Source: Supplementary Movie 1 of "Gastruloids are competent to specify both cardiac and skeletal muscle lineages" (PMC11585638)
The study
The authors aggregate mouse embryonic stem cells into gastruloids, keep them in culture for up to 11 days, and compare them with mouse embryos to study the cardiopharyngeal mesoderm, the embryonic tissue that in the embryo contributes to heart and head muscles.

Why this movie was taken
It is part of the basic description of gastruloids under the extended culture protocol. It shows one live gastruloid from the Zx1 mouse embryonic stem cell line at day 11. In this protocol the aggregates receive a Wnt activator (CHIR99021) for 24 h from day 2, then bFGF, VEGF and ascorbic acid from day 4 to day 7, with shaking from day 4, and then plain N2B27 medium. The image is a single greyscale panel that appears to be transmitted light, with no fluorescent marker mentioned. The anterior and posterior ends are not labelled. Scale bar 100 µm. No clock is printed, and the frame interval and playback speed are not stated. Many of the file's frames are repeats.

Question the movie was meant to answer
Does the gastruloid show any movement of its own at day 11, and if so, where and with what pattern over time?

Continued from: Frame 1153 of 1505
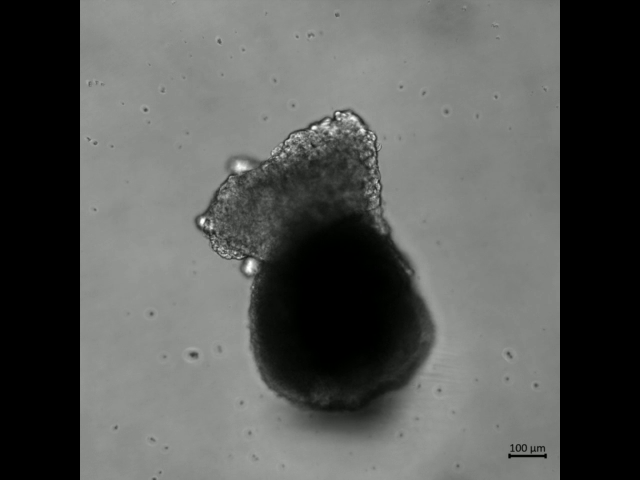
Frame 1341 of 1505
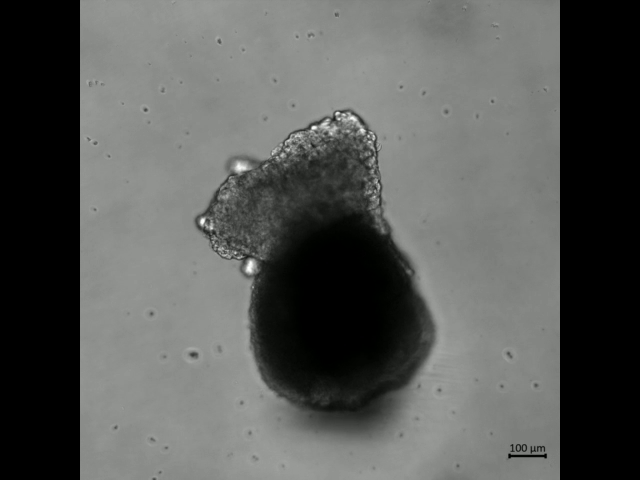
The gastruloid contracts four times in this interval, at first in step with its earlier rhythm and then in a cluster. The lobe pulls at 1195, 54 frames after the pull at 1141, then swings to the outward phase at 1201 and is relaxed by 1207. A weak, slow pull of 2–3 µm at 1243–1252 partly relaxes, and a full contraction follows at 1261–1267. Two more come early, at 1297 and 1315, with incomplete relaxation between them. Each moves the pointed corner or the upper-edge body by roughly 5–8 µm. Just before the 1297 pull, and after the 1315 one, the far rim bulges about 4 µm outward for one image. By 1333–1341 the lobe is at rest. Nearby debris does not follow, although a few loose particles drift by 10–20 µm over the interval.

The muscle-type cells are thus repeatedly active, with spacings of about 66, 36 and 18 frames after 1195. Closely spaced beats in an otherwise steadier series could be early extra beats from a second pacemaking site, which immature cardiomyocytes could provide. Bursts of skeletal-type muscle cells are the alternative, and no marker distinguishes them.

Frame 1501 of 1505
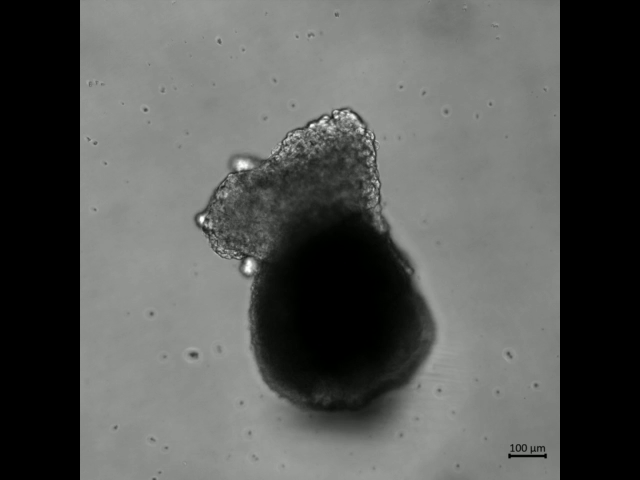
The gastruloid's lobe settles back into an even series of contractions, pulling at 1369, 1423 and about 1480, roughly 54–60 frames apart, and relaxing fully after the first two. At 1369 and 1423 the pointed corner and junction body are drawn about 6–7 µm inward while the upper-edge body slides toward the corner. The last contraction is longer: the lobe stays pulled in from 1483 to 1495. By 1501 it has swung to the second phase, with the upper-edge body more than 10 µm from its position at 1495, the corner and junction body outward, and the far rim still inward. Nearby debris stays put.

This is the same two-step deformation seen at 859, 919 and 1045, so probably the same coupled muscle-type cells are activated in the same order. The opaque edge at the lobe's base is again farther toward the lobe at 1501, which tissue displacement alone could explain.

Contractility persists undiminished to the end, and the regular spacing after the cluster near 1300 favours cardiomyocyte pacemaking. Cardiac identity is still not shown, and the long last event may hold more than one contraction.

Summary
This day-11 gastruloid combines a dense, opaque mass with a thinner lobe that contracts repeatedly throughout the movie and relaxes each time to nearly the same shape. About 25 full contractions occur, with a few weaker ones. Muscle-type cells probably shorten after a calcium rise, pull on coupled neighbours and relax; elastic tissue then restores the shape. In the mouse cardiac crescent, the first contractions likewise accompany sarcomere assembly and rapid calcium transients (PMC5059139). No calcium, sarcomere or lineage signal was recorded here, so this mechanism is inferred.

A typical contraction starts with the pointed corner and junction body pulled inward by 5–8 µm as the far rim draws in. The corner and upper edge then swing outward, away from the dense mass, while the rim is still drawn in, and everything relaxes. The pairs 859–865, 919–925 and 1045–1051 show this best. The dense mass shifts by only 1–2 µm and debris stays put.

Frame 1 closely resembles 1501, the second phase of a contraction, so the movie opens during one and its first shape is not the resting shape.

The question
Answered for movement and place, partly for pattern. The gastruloid moves by itself, in the lobe and at its junction with the dense mass. Most contractions begin 48–66 file frames apart, for example at 691, 745, 805, 859, 919, 985 and about 1045, and usually last about 12 frames. The rhythm is not strict: double or prolonged events occur near 262–283, 478–499 and 577–610, a cluster at 1261–1330, and pauses of about 90–114 frames precede 376, 577, 691 and 1141.

The image changes only about every six file frames, so a contraction spans just two or three distinct images, very brief ones could be missed, and no real-time rate can be given. The near-regular recurrence favours cardiomyocytes, but cardiac identity is not shown. A second day-11 gastruloid from the same study, made from another cell line and presented the same way, also pulls repeatedly, typically about 48 frames apart and with similar irregularities.

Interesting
First, corner and upper edge reverse direction within one contraction while the far rim stays drawn in. Regions activated in sequence could do this, as could one region pushing softer tissue. Confidence is high for the order and low for the cause. Calcium imaging with tissue-motion mapping at a known frame rate would test it.

Second, long pauses tend to follow double or prolonged events (262–283, 478–499, 577–610), as after premature beats in heart muscle, but the cluster at 1261–1330 is not followed by one and the pause before 1141 follows a single contraction. Many contractions are also preceded by an inward creep of 1–2 µm, which at 1111–1123 appeared without a prompt contraction. Confidence is moderate for the pattern and low for the mechanism; simultaneous voltage or calcium recording would show whether beats are skipped or fail to spread.

Third, the edge of the opaque tissue moves about 3 µm toward the lobe in the outward phase and slightly back in the inward pull. Displacement of dark tissue explains this without local thickening, so the site of the contractile cells is open. Staining for cardiac troponin T and skeletal myosin could locate and identify them; blebbistatin should stop active movement.

